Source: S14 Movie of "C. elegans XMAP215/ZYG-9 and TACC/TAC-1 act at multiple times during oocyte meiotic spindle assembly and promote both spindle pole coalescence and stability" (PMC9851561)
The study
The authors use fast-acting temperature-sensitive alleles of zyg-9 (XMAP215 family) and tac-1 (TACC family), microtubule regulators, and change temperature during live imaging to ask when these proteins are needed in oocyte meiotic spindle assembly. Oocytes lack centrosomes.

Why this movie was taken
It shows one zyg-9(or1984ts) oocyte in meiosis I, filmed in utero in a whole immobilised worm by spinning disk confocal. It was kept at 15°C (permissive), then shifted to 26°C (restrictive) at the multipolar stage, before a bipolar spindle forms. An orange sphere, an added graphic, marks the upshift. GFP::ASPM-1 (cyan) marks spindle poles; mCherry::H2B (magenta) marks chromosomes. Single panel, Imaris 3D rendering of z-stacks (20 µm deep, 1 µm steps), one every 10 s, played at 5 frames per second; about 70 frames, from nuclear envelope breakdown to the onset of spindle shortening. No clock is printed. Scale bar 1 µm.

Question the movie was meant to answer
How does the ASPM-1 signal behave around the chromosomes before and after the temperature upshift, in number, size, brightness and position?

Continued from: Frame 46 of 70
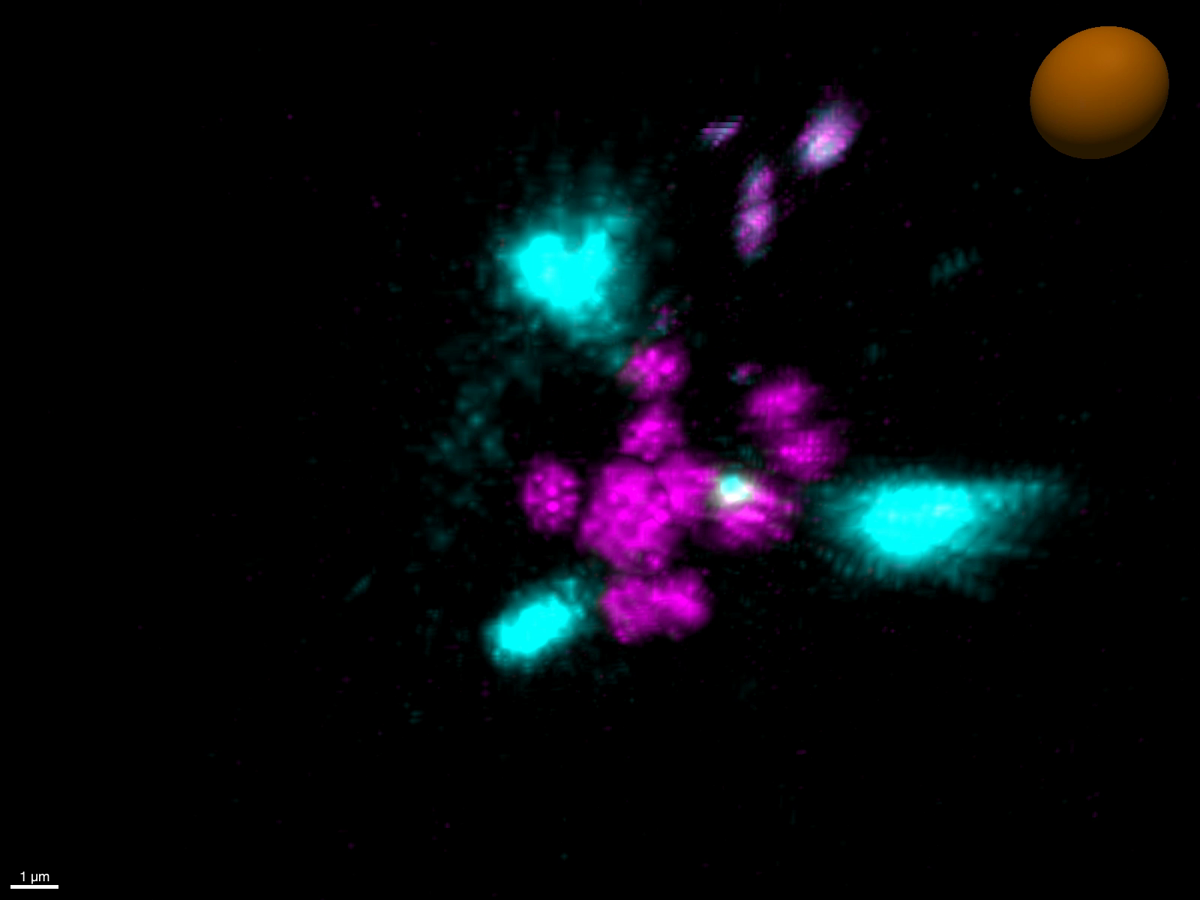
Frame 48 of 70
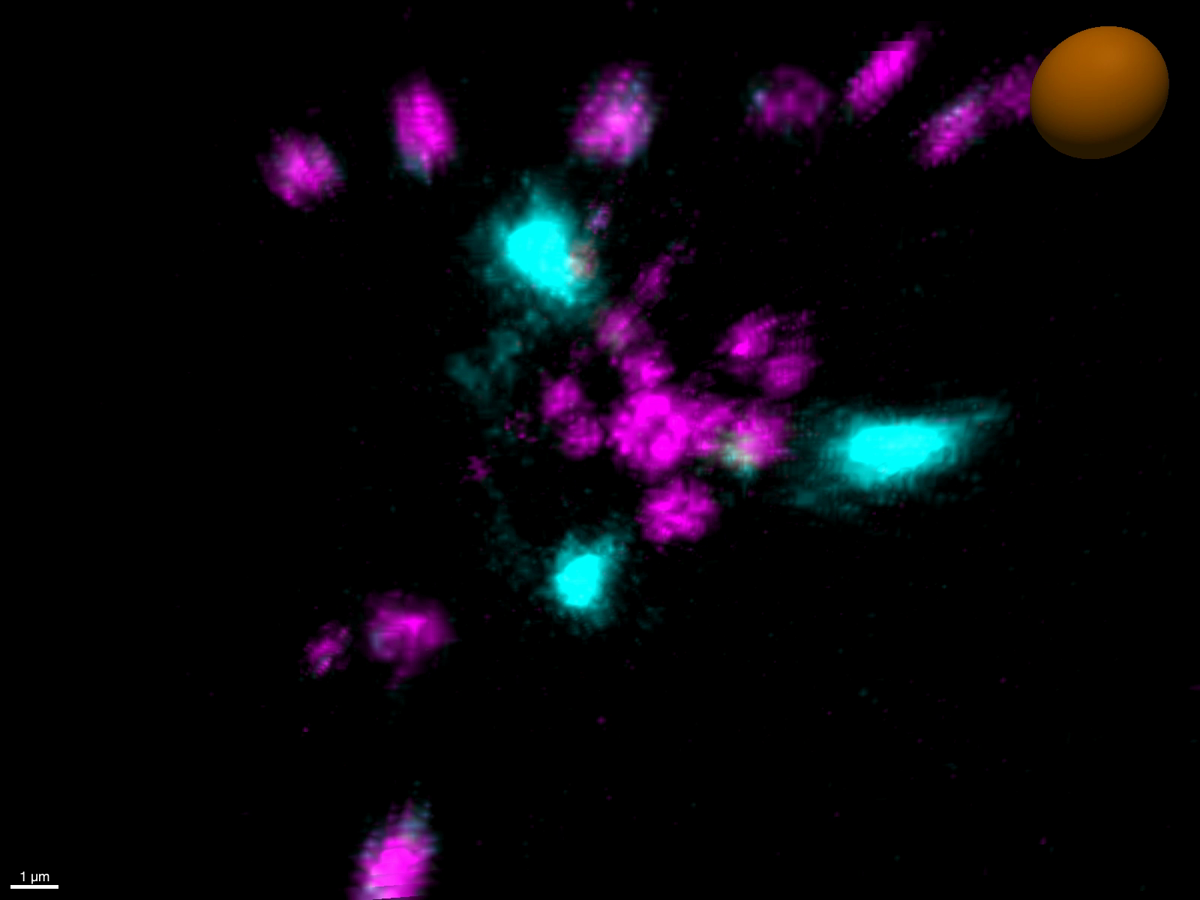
The oocyte still has three poles, and its smallest ASPM-1 cluster is dimming rather than moving to one of them. Over these 20 s the flank remnant fades from a bright point to a dim smear against the same bivalent, without travelling to a pole. Its minus ends may be dispersing, or it may have shifted out of focus.

The upper pole's notched core fills in within about 10 s and then rounds up, consistent with its clusters fusing. It now matches the third pole, the one with the halo fanning toward the bivalents, which was largest until frame 46. In the last 10 s all three poles look smaller together and their spacing narrows from about 8.5-9.5 to 7-8.5 µm. A shared change like that points to the oocyte moving in depth, not to loss of ASPM-1 or convergence.

About ten extra H2B-labelled bodies ring the spindle in the last frame. They are probably sperm nuclei outside the oocyte. The worm is immobilised and the spermatheca, where sperm are stored, is where an ovulated oocyte goes next [PMC3650001]; a similar ring appears in the control oocyte, so ovulation is probably moving the oocyte and giving the bivalents their smeared, split look.

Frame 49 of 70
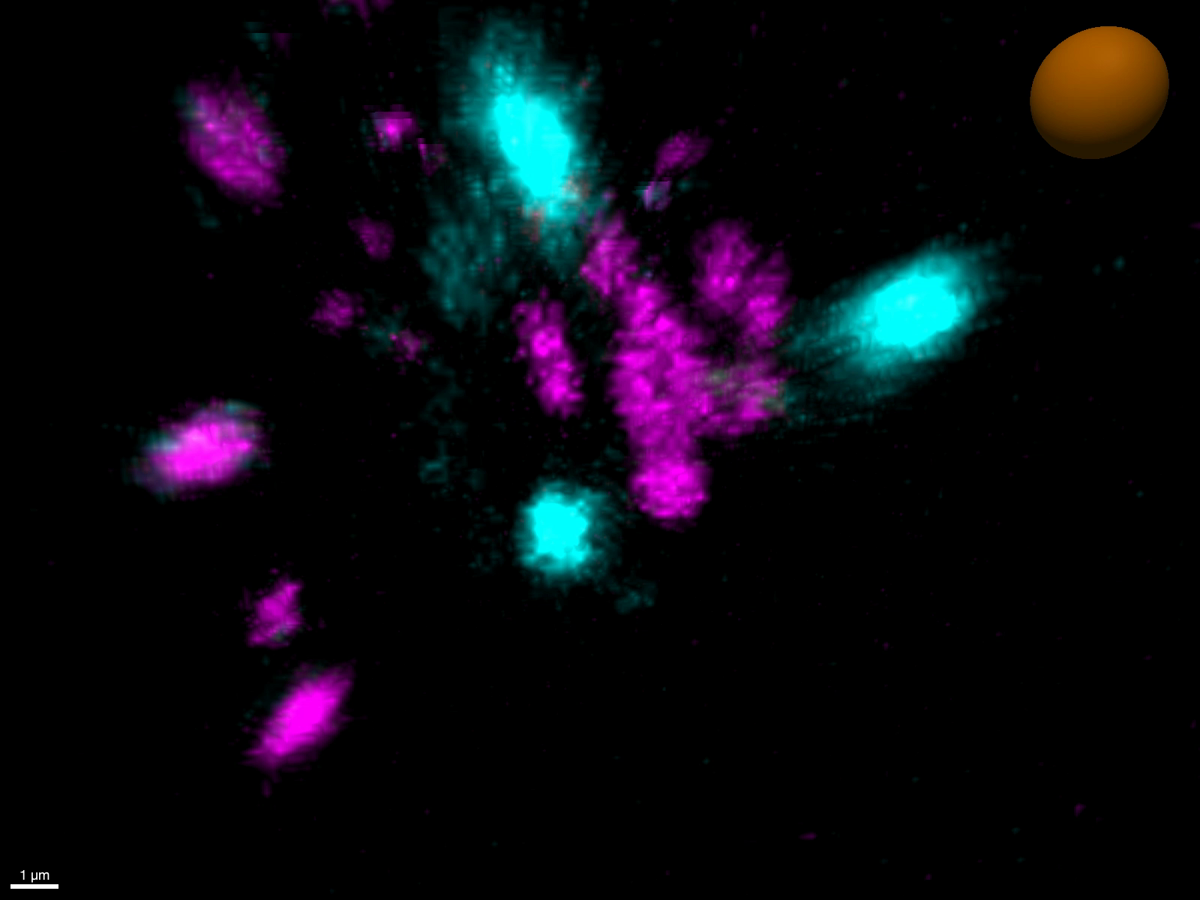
The oocyte holds its three-pole arrangement, with no pole moving into another. The lower pole is about 7 µm from each of the other two in the previous frame and 8-9 µm in this one, so the triangle is now nearly equilateral. Much of that spread is probably movement of the oocyte during the stack: the surrounding sperm nuclei jump several micrometres relative to the spindle and fewer remain, and the bivalents are smeared in one direction. The same motion could account for the upper pole's longer core, although that pole is now slightly the largest.

The flank remnant continues to fade, now a barely visible haze over its bivalent; its minus ends may be dispersing. The third pole's ASPM-1 halo still fans toward the bivalents, which stay grouped inside the triangle, so the poles probably remain mechanically coupled to them. Nearly three minutes (170 s) after the upshift, clustering within each pole persists, but merging between poles is not evident.

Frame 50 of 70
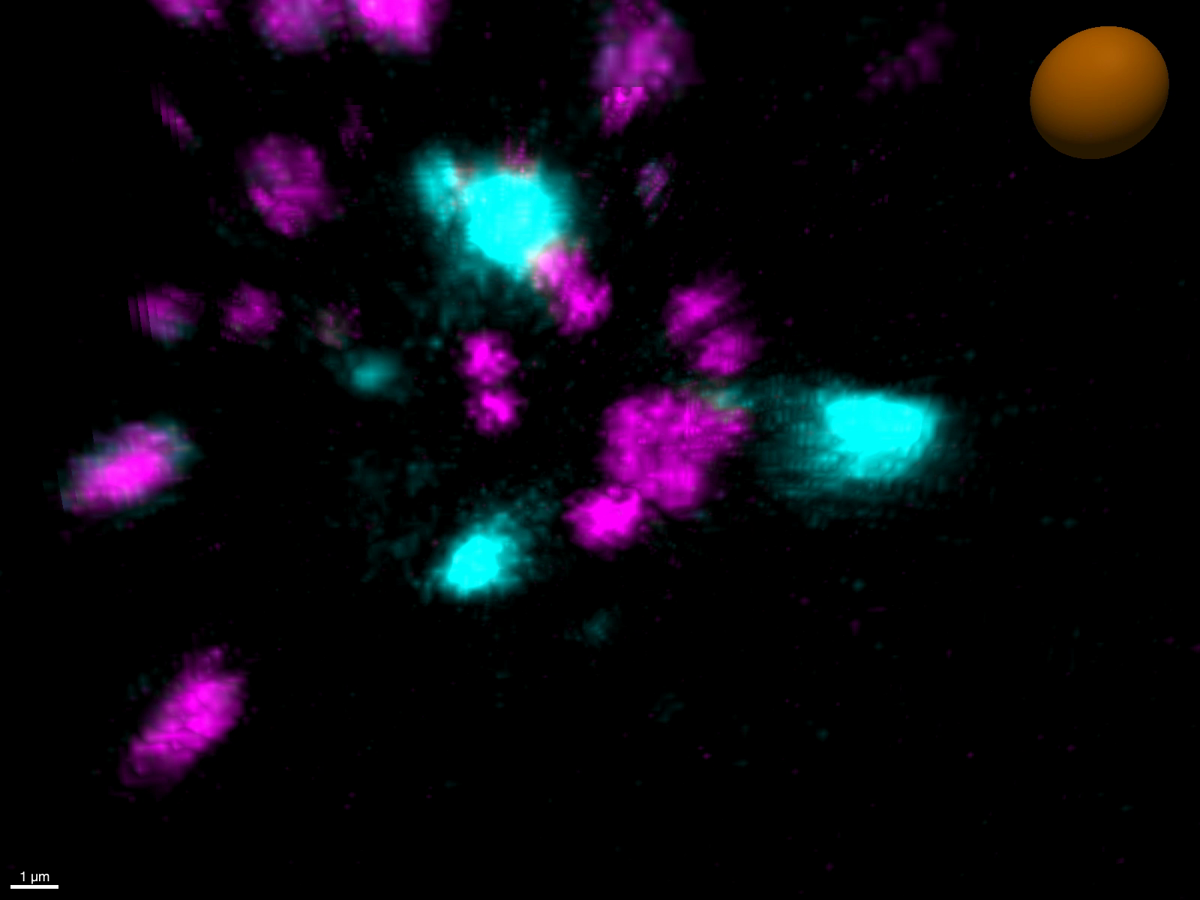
The oocyte keeps three separate poles 180 s after the upshift, and its bivalents are held among them without lining up on one axis. The upper pole's elongated ASPM-1 core becomes a rounded mass about 2 µm across, with a smaller lobe beside it. Because the bivalents also look less smeared, the earlier elongation was probably movement of the oocyte. The upper and lower poles draw from about 8 to 7 µm apart, while the other two spacings stay near 9 µm. That change is too small to call coalescence while the oocyte is moving.

Several bivalents are again visibly two-lobed. One lies against the upper pole with its long axis pointing toward it, while most cluster nearer the pole with the fanned halo, suggesting uneven engagement with the poles. A dim ASPM-1 patch about 1 µm wide appears outside the chromosomes, roughly 4 µm from the upper pole. It may be a small new cluster of minus ends, or existing haze brought into view by movement.

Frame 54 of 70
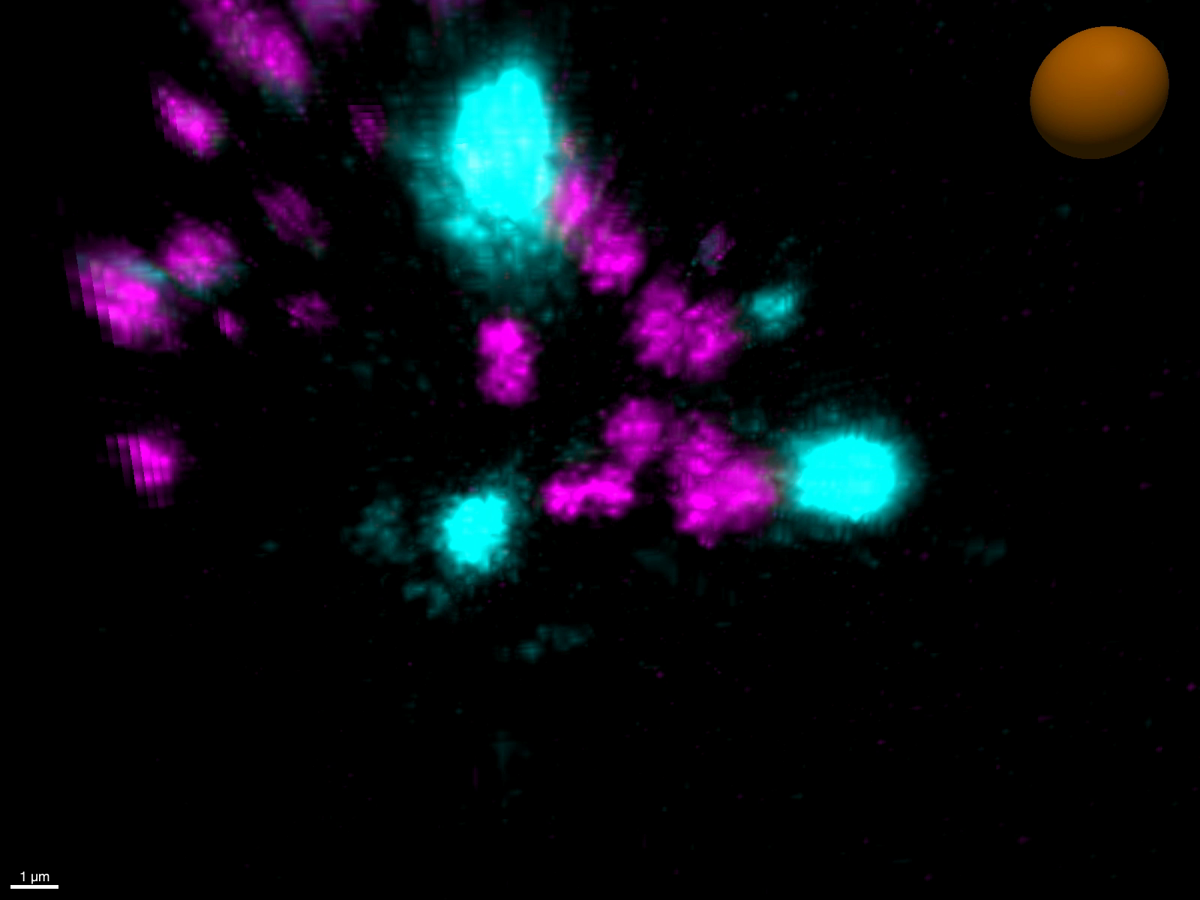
The oocyte keeps building up ASPM-1 at its three poles 220 s after the upshift, but does not merge them. The upper pole, already the largest at frame 50, gains most: its core lengthens from about 2 to 3 µm and its lobe is no longer distinct, probably absorbed, although axial smear could add length. The third pole trades its fan for a compact, rounded mass of about the same area, and in the last 10 s sits nearly against the bivalents. Pole spacings rise and fall between about 6 and 10 µm without converging.

A fourth ASPM-1 focus appears as haze over the flank bivalent, then becomes a patch about 1 µm wide at its outer end. It lies where the flank remnant faded, so those minus ends had probably not dispersed. The earlier patch outside the chromosomes did not persist.

The six bivalents are countable again, one against the upper pole and three near the opposite side. They remain divided among poles rather than aligned, so minus-end clustering works locally while bipolarity has not emerged.

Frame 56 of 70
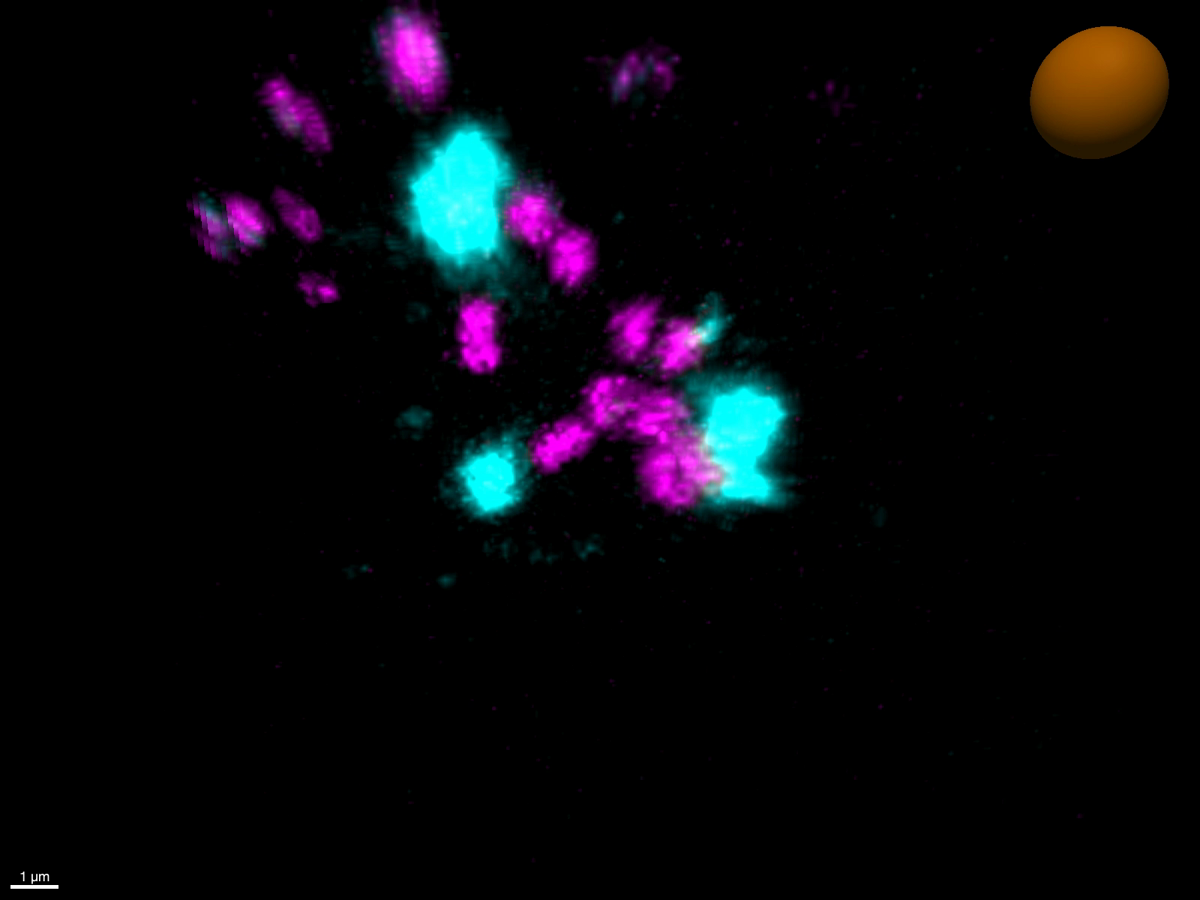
The oocyte remains tripolar 240 s after the upshift, with bivalents oriented along several pole-to-pole directions instead of one axis. One two-lobed bivalent points end-on at the upper pole, a second lies between the upper and lower poles, and another points toward the lower pole, while the largest group abuts the third pole. Microtubules from different poles are therefore probably engaging separate bivalents.

That third pole loses its rounded shape within 20 s, becoming a notched, two-part ASPM-1 mass that now overlaps its neighbouring chromosomes. This may be partial splitting or rearrangement of minus-end clusters. The small fourth focus thins to a sliver against the outer lobe of the flank bivalent, still unmerged.

In the last 10 s pole spacings fall from about 7-10 to 5-8 µm and all three poles lose a third to a half of their area, but the bivalents look smaller too. Movement of the oocyte in depth therefore probably explains most of this, and it is not yet evidence of coalescence.

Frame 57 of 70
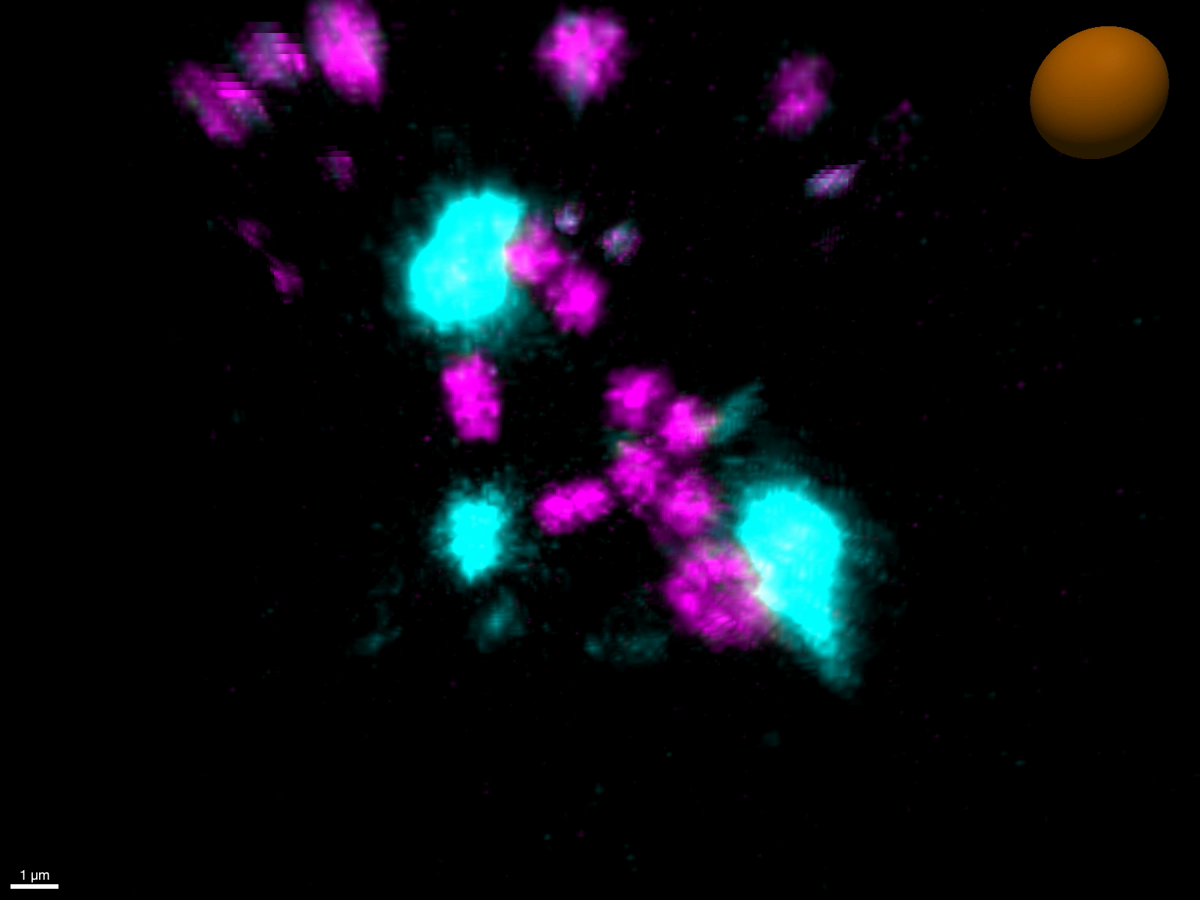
The oocyte stays tripolar 250 s after the upshift, and its third pole has not split as I suggested at frame 56: the notched, two-part ASPM-1 mass is now one continuous wedge with a tail pointing away from the chromosomes. Its minus-end clusters have probably re-fused, though the notch may have been a distortion from movement.

This pole now lies over 1 µm farther from each of the other two, about 9 and 6.5 µm away, while the upper and lower poles stay about 6 µm apart. The neighbouring bivalent, now ring-like and probably seen end-on, shifts with it and stays in contact, as expected if they are coupled. The sperm nuclei also shift by micrometres, so movement of the whole oocyte could explain the displacement. Either way, the previous frame's apparent convergence did not last.

The fourth focus is a dimmer sliver projecting from the flank bivalent, still unmerged, and the bivalents keep their separate orientations.

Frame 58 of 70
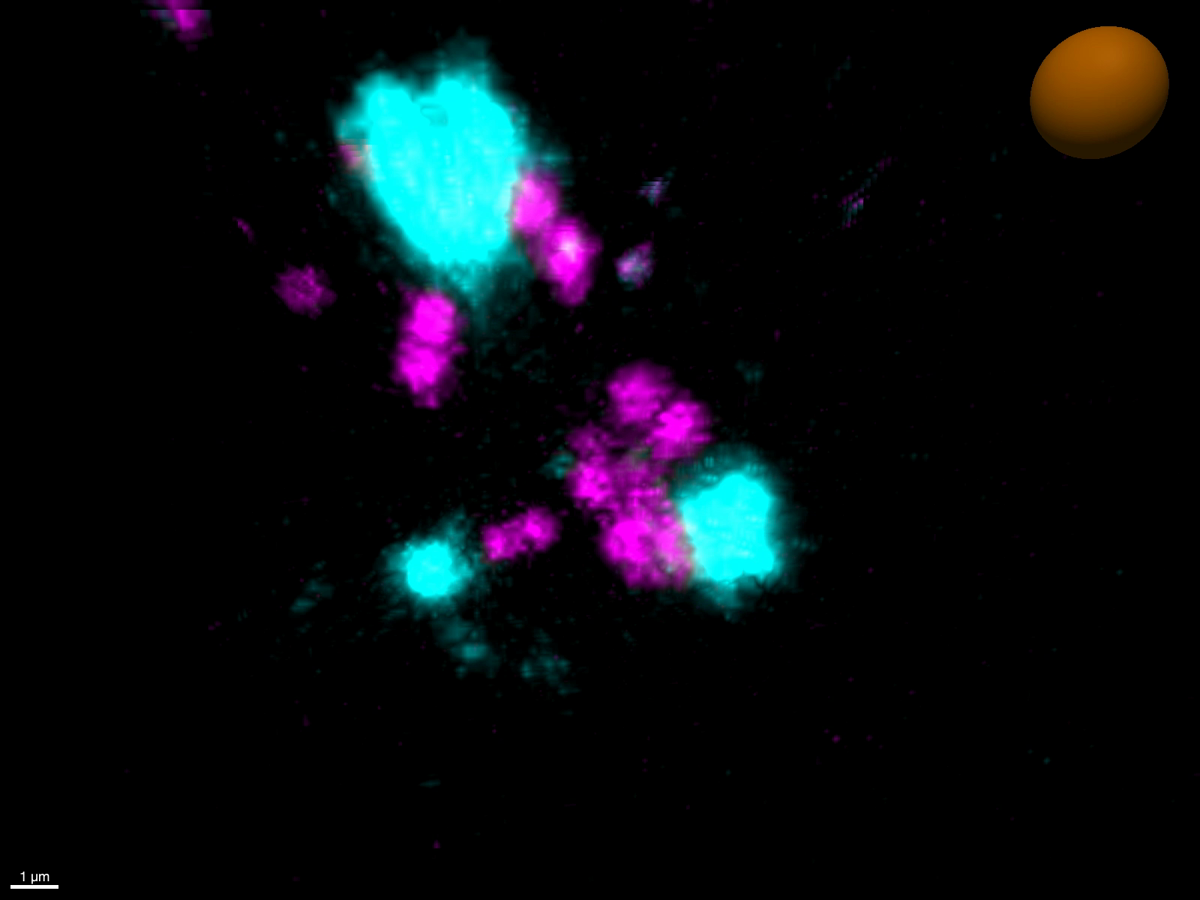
The oocyte remains tripolar 260 s after the upshift, and its upper pole draws farther from the lower one, taking two bivalents with it. That spacing widens from about 6 to 8.5 µm, while the third pole stays roughly 9.5 and 6.5 µm from the upper and lower poles. The bivalent I placed between the upper and lower poles travels with the upper pole, and faint ASPM-1 now extends from that pole beside it, so the two are probably linked by microtubules.

The upper ASPM-1 mass grows from about 2.5-3 to 3.5-4 µm across and becomes notched at its outer edge. Its area doubles within 10 s, too fast for recruitment alone, but much of that only regains the size it had at frame 54, before all three poles shrank together as the oocyte moved in depth; against that earlier size it is about a third larger. Its clusters may also be loosening, or the pole may be smeared by movement, since most sperm nuclei leave view. The lower and third poles instead become more compact, the latter losing its tail. The fourth focus is no longer clear, but it has faded and returned before.

